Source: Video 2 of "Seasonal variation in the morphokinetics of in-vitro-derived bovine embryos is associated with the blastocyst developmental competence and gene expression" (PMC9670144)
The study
The authors collect cow oocytes from slaughterhouse ovaries in the cold and hot seasons, mature them in vitro (22 h), fertilise them (18 h) and culture the putative zygotes in a time-lapse incubator. They compare division timing, cleavage pattern, morphology and blastocyst formation between seasons.

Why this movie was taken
It is a representative example of one of the cleavage categories used to sort embryos. It shows one putative zygote, cultured individually in a dish made for the Miri time-lapse incubator. Imaging is transmitted red light (635 nm, 20x objective, NA 0.35), shown in grey, with no stain or fluorescent marker. The system records every 5 min through seven focal planes; which plane is shown is not stated. Single panel. The printed clock runs from 20.3 h to 110.7 h; the paper counts time from fertilisation, but does not say whether this clock does. No scale bar; the season of this embryo is not stated.

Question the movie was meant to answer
How does this zygote divide over time, in the number, relative size and timing of the cells produced?

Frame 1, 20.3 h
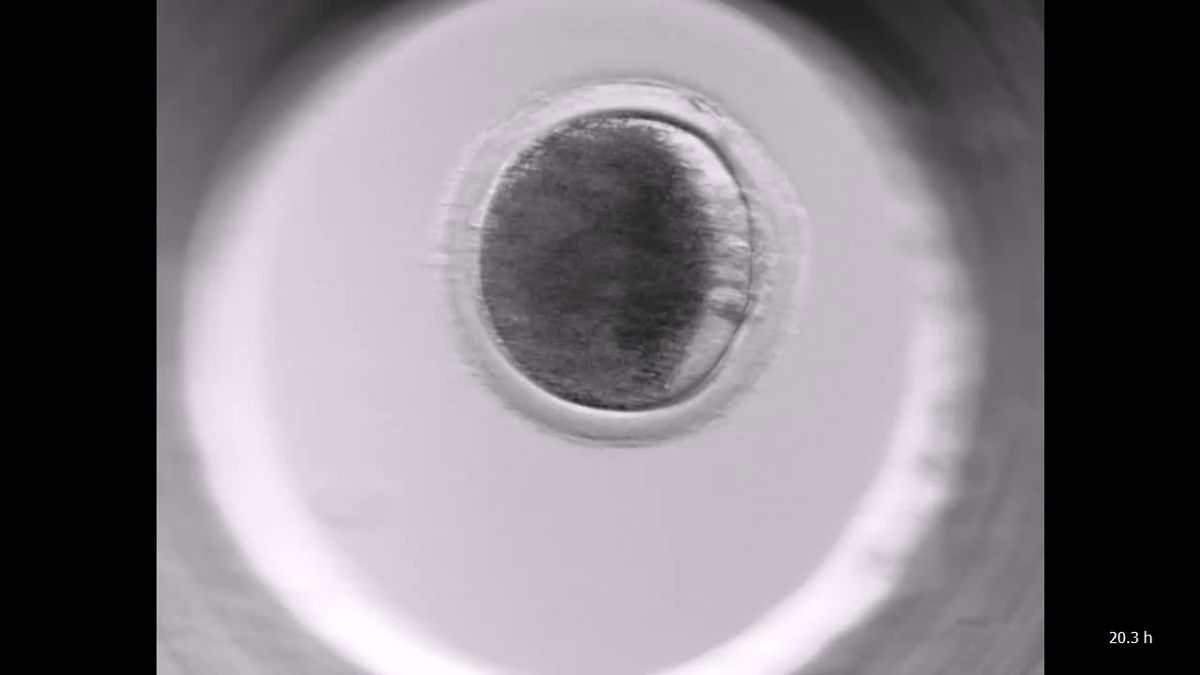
This is a single, uncleaved bovine egg cell, a putative zygote stripped of its cumulus cells and lying inside its glycoprotein coat, the zona pellucida, seen as the thick pale shell. Its cytoplasm looks nearly opaque because cow eggs are packed with lipid droplets, which scatter transmitted light; they also hide any pronuclei, so fertilisation cannot be confirmed here. The dark mass sits to one side, leaving a clear crescent against the zona. That is probably perivitelline space opened as the cell shrank from its coat, though a lipid-poor zone of cytoplasm could look similar. A small darker body in the crescent may be a polar body, but one plane cannot settle it.

In a normal zygote, sperm-triggered calcium oscillations complete meiosis, two pronuclei form and replicate DNA, and the first mitosis follows, in cattle usually about a day or slightly more after insemination. Cleavage then partitions the cytoplasm without growth, driven largely by maternal RNA and protein until major genome activation around the 8- to 16-cell stage. Spindle position and centrosome number, normally set by the sperm's contribution, decide whether the daughters are two and equal. The movie tests this. At 20.3 h no furrow is visible, consistent with interphase before the first division.

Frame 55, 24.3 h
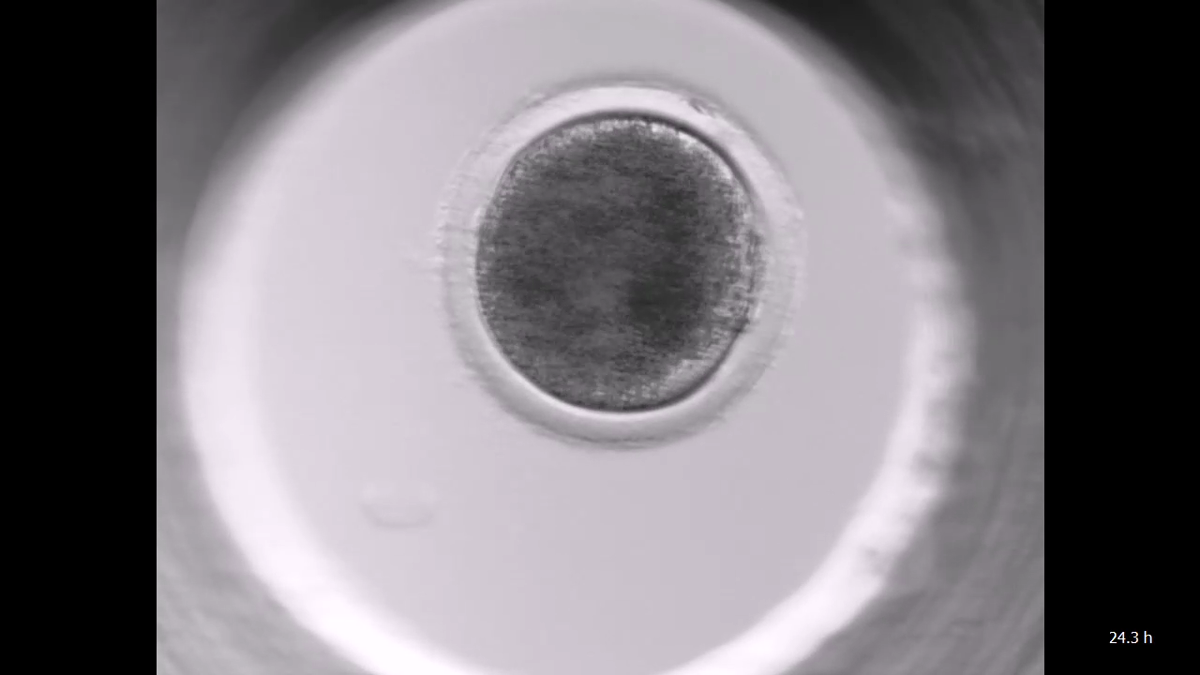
The zygote is still one cell, but its interior is reorganising. Dark, granular cytoplasm advances unevenly into the clear crescent, whose lower part stays open longest, and by 24.3 h it reaches nearly the whole margin. The zona and the overall outline hardly change, and the advancing edge is ragged and grainy rather than a smooth membrane. I therefore now lean away from the earlier perivitelline-space reading: the crescent was more likely lipid-poor cytoplasm, which droplets and other organelles are re-entering. Re-expansion of a shrunken cell, or its rotation inside the coat, remains possible.

In other mammalian zygotes, microtubules and actin move organelles while the pronuclei migrate and before mitosis. Something similar probably happens here, and it could influence how evenly the daughters share lipid and mitochondria. The denser patch that remains off-centre shows that mixing is incomplete. No pronuclei, spindle or furrow is visible, so the redistribution alone does not prove fertilisation or mitotic entry. The possible polar body is still unresolved at the margin.

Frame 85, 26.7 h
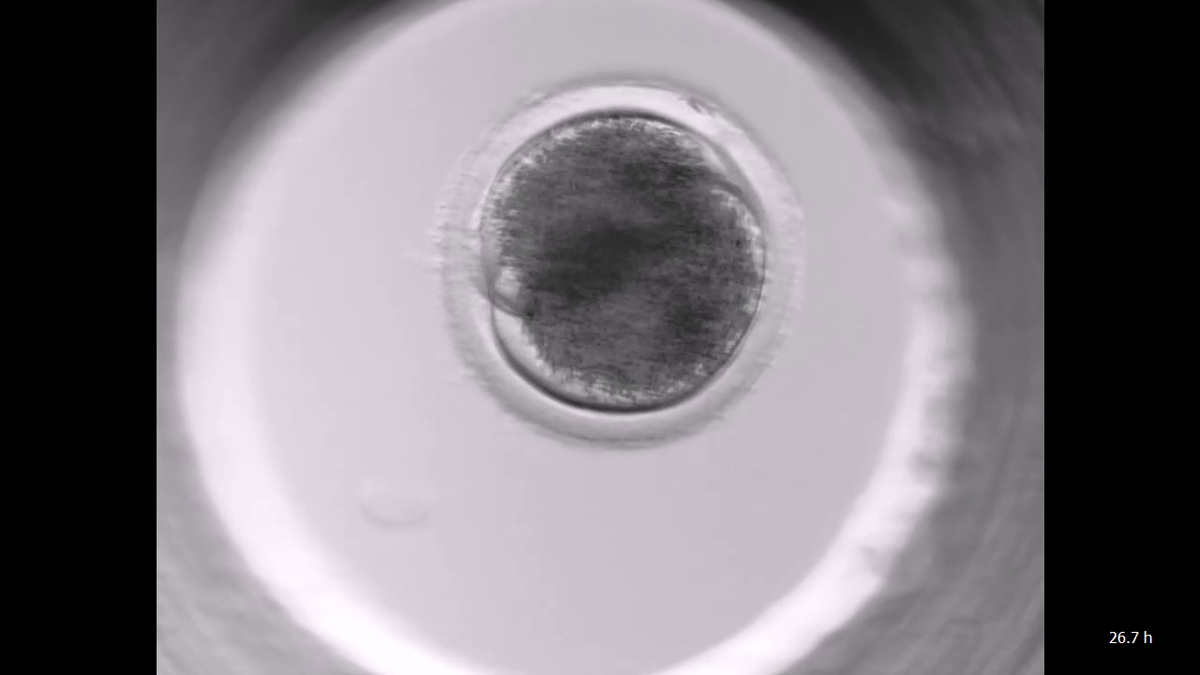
The zygote has entered its first cleavage. It holds nearly round until about 24.9 h, and its outline deforms slightly by 25.4 h. A furrow then bites into one side by 25.9 h, and an opposing indentation is clear by 26.2 h. Cytokinesis is therefore fast after a long quiet phase, and starts unevenly around the equator. In animal cells, the anaphase spindle activates RhoA at the cortex, and an actomyosin ring pulls the membrane inward; presumably that happens here.

The two notches face each other across the middle, suggesting two roughly equal daughters. The new dark oblique band between them is probably the cleft region where the daughters overlap. Complete separation, or a third cell hidden out of focus, cannot be judged from one plane.

Pale margins reopen as granules withdraw from the surface, mostly beside the furrow. They may be lipid-poor cortex or new perivitelline space. The division supports activation and mitotic entry, although parthenogenetic eggs can also cleave.

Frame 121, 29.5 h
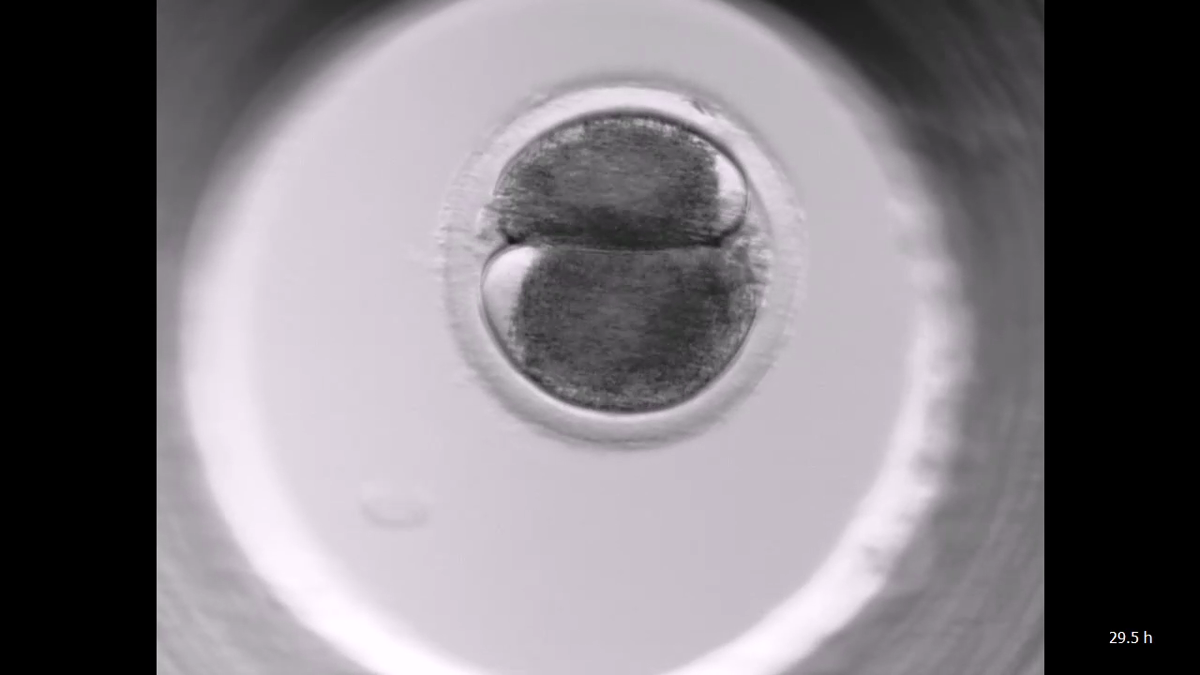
The first cleavage has now resolved into two cells, and the daughters are settling against each other. The oblique dark cleft swings until it lies almost straight across the embryo, mostly between 27.1 and 29.0 h, and sharpens into a thin continuous boundary. The pair has probably shifted or rolled inside the zona, so that the contact is now seen edge-on. Relaxing cortical tension and E-cadherin adhesion, known to broaden such contacts in mouse embryos, may also help flatten it.

Each daughter polarises its contents: a clear pocket grows beside the contact, at opposite ends in the two cells. A smooth membrane encloses each pocket outside the granular edge, so these pale areas are lipid-poor cytoplasm, not perivitelline space. Cytoskeletal transport probably packs droplets away from them.

I would soften "roughly equal": one daughter looks smaller in this plane, though tilt could exaggerate that. Grainy material by the cleft could be fragments. No second division has begun.

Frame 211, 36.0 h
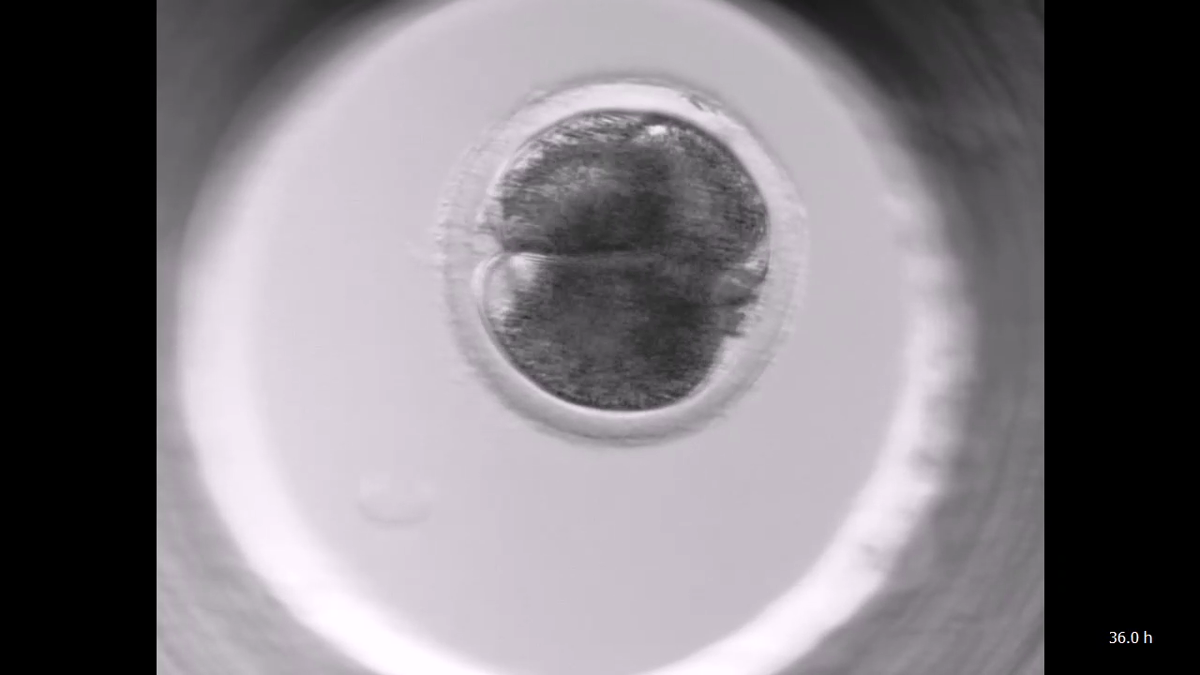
The two-cell embryo probably divides asynchronously: the larger cell goes first, giving a three-cell stage, and the smaller follows within about an hour. Until about 33.6 h both cells keep their outlines while granules refill the clear pockets, much as they did before the first division. The repeat suggests that this traffic of droplets and organelles follows the cell cycle, probably through cytoskeletal remodelling.

By 33.9 h, one sampled step of about 15 minutes later, a notch has cut into the larger cell's free flank, its clear pocket has reopened beside the old contact, and a dark band runs inward from the notch. A separate contour lies between this notch and the old contact, so a new furrow fits better than a tilting of the first cleft, though cells also slide. The smaller cell still has an unbroken outer contour at that moment. Between 34.4 and 34.7 h its margin changes in turn: a gap opens under the zona, its cortex clears, and by 36.0 h a dark band crosses it beneath a small pale gap. Three cells are well supported from 33.9 h and four are likely by 36.0 h, although one plane cannot show all of them.

Sister cells with different cycle lengths are common in cattle. Just under eight hours between the first furrow and the next is close to the 9.1 ± 1.3 h second cycle measured in other bovine embryos (PMC3348877).

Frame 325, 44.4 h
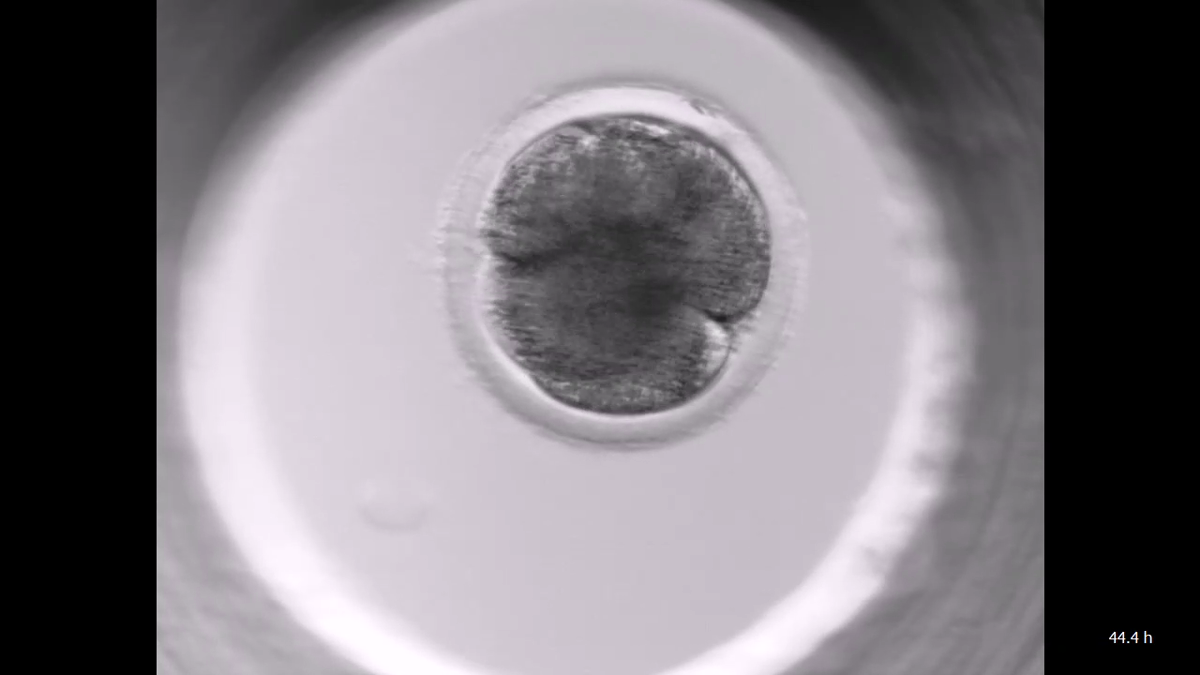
The embryo spends most of this interval in a quiet phase, probably the interphase after its second round of cleavage, then rearranges quickly as a third round begins. From 36.0 to about 41.5 h the outlines barely change. The dark band and marginal gap in the formerly smaller cell persist, and so does the notch on the flank of the formerly larger one, supporting real cell boundaries at both sites. Three outlines are clear, and a fourth cell is likely because each two-cell-stage blastomere had shown its own apparent division; it may lie above or below this plane.

Granules slowly refill the clear pocket beside the old contact, and it is nearly gone by 43.1 h. This third refilling strengthens the link between organelle traffic and the cell cycle, though cell rotation could contribute.

From about 42 h one cell bulges along the margin. Between 42.6 and 43.5 h a sharp notch forms against its neighbour, a new clear pocket opens there, the old contact disappears, and a small clear pocket briefly returns where it met the margin. A dark cleft at that site is back by 44.4 h. Rapid reshaping with clearing of the cortex resembles the start of both earlier rounds, and it comes about nine hours after the second round began, close to the 8.1 ± 1.3 h third cycle measured in other bovine embryos (PMC3348877). Cells sliding to new contacts would look similar, and no extra daughter is resolved yet.

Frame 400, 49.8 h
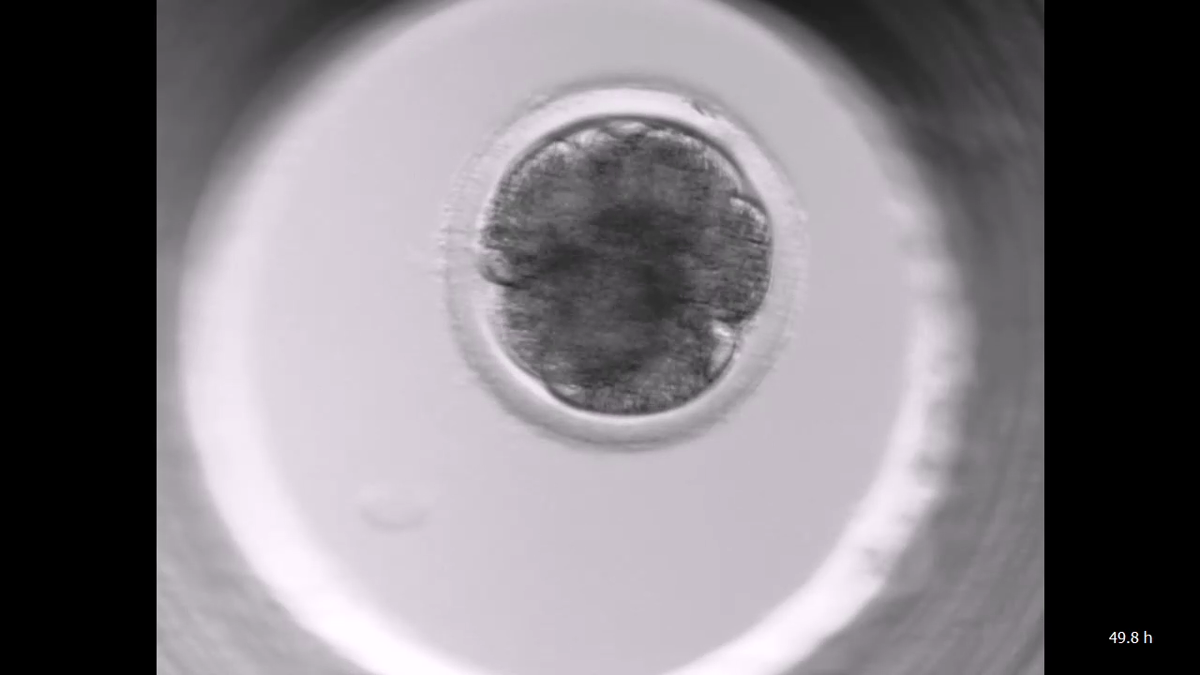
The embryo completes the visible part of its third round of cleavage, with two new cell borders appearing at almost the same time. By 45.2 h a second notch cuts into the cell that had bulged along the margin, setting off a narrower lobe between two notches. At the same moment a fine pale line runs inward from the margin beneath the zona at the opposite arc, and between 45.4 and 46.3 h a V-shaped cusp deepens there, with a rounded shoulder and clear cortex on each side and a lens of clear space above it. Lobe and cusp then keep their places to 49.8 h, so they are more likely new daughter cells than passing deformations. Probably an actomyosin ring cut each border, although a neighbouring cell sliding into focus could look similar.

The two shoulders are similar in breadth, which hints at fairly equal daughters; the lobe's narrowness does not prove an unequal division, because part of the cell may lie out of plane. I favour at least six cells, but overlap of lipid-dense cytoplasm prevents a count.

At the old cleft, a small clear protrusion becomes distinct by 48.9 h, perhaps a bleb, fragment or cell edge. Events spread over roughly two to three hours, from 43 to 46 h, fit a moderately staggered round about nine to twelve hours after the second, plausible for cattle.

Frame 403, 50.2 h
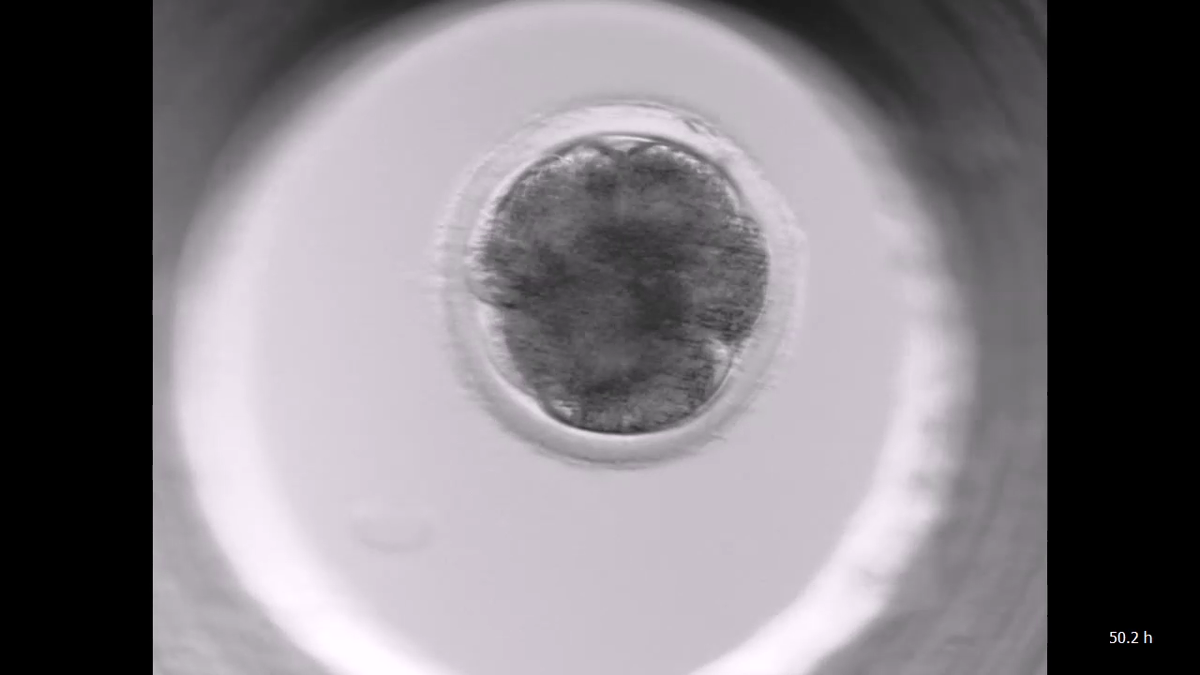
The embryo does not visibly divide in this short interval. The V-shaped cusp, its two rounded shoulders and the lens of clear space beneath the zona were already present from about 46 h; they only look crisper at 50.2 h because the whole dish shifts and refocuses between the two frames, a change shared by zona and surroundings. The fainter protrusion at the old cleft probably has the same explanation.

The cusp has therefore held its place for about four hours, which supports its being a stable border between two cells. The narrower lobe between its notches also keeps its outline. At least six cells remains plausible, not proven, and the third round shows no sign of extending beyond about 46 h.

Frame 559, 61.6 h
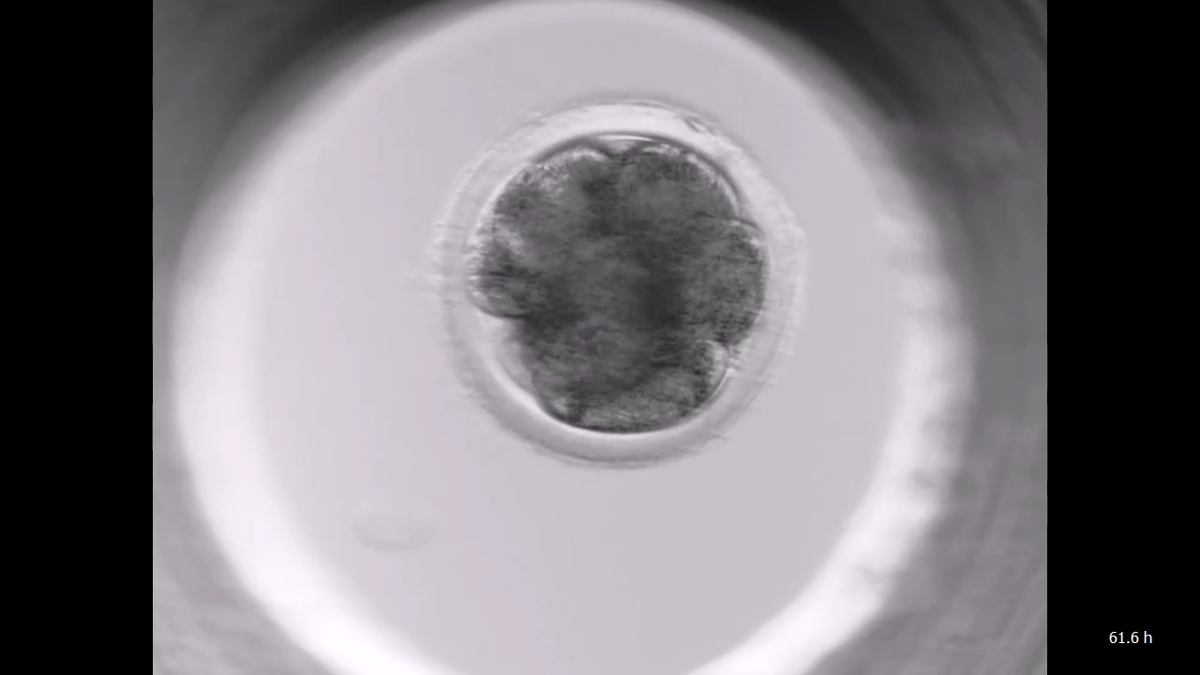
The embryo has entered a long quiet phase, with no new furrow clearly cutting through a cell. The cusp beneath the zona shallows at about 52 to 56 h as granules spread toward the margin, then deepens again between its two shoulders by 61.6 h, and the narrower lobe persists throughout. Borders that have lasted more than fifteen hours since the third round are probably stable blastomere contacts rather than passing deformations.

The clearest change is slow and local. At the old cleft, a pale boundary begins to set off a small, granular lobe by about 56 h, and by 61.6 h the lobe is rounded, with clear space opening beneath it. Its dark contents and persistence argue against a transient bleb; it is probably a small blastomere, a large fragment or the exposed part of a bigger cell, set off by local cortical contraction or sliding.

Other bovine embryos pause in just this way. In one study, 99.6% of those that became blastocysts showed a lag phase, commonly in the fourth cell cycle and lasting 41.5 ± 5.9 h there (PMC3348877), around the time the embryo's own genome takes over. Developmental arrest would look the same so far. The scalloped margin shows no compaction, and at least six cells remains my estimate.

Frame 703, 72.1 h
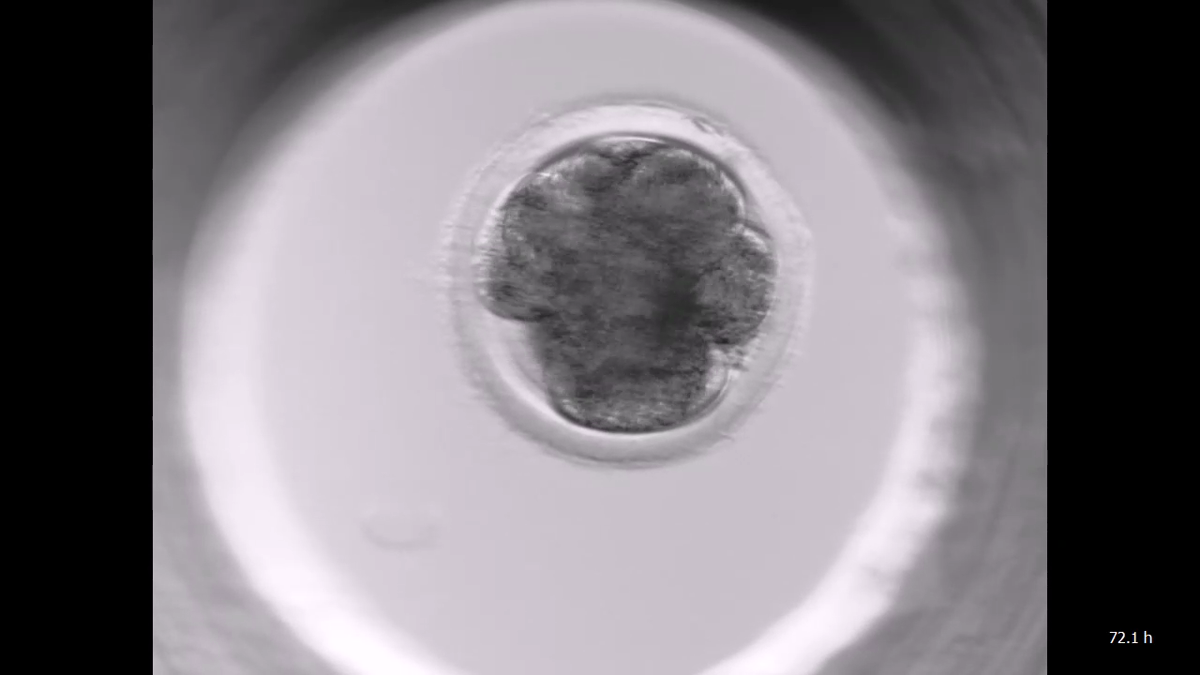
The embryo remains in its long pause: no new furrow cuts through a visible cell, about 26 h after the last borders of the third round appeared. Its surface cells slowly round up instead. The blastomere below the old cleft draws back, widening the clear space beside it, and the narrower lobe bulges more distinctly between its notches. Cortical actomyosin tension outweighing adhesion probably drives this, though slow sliding could contribute. Compaction would flatten these borders, so it has not begun.

At the old cleft, granules partly refill the pale area above the small lobe. The neighbouring shoulder still keeps a curved edge of its own, traceable as a fine line at about 66 to 71 h and faint at 72.1 h, which continues behind the lobe. The lobe may therefore be a separate small blastomere or fragment lying over the shoulder, or a projection of a larger cell; this plane does not decide.

Slow rearrangement suggests living cells. A pause of this length is still shorter than the fourth-cycle lag recorded in bovine embryos that go on to blastocysts, about 41 to 45 h on average (PMC3348877, PMC10036495), so it gives no evidence for arrest. At least six cells remains my estimate.

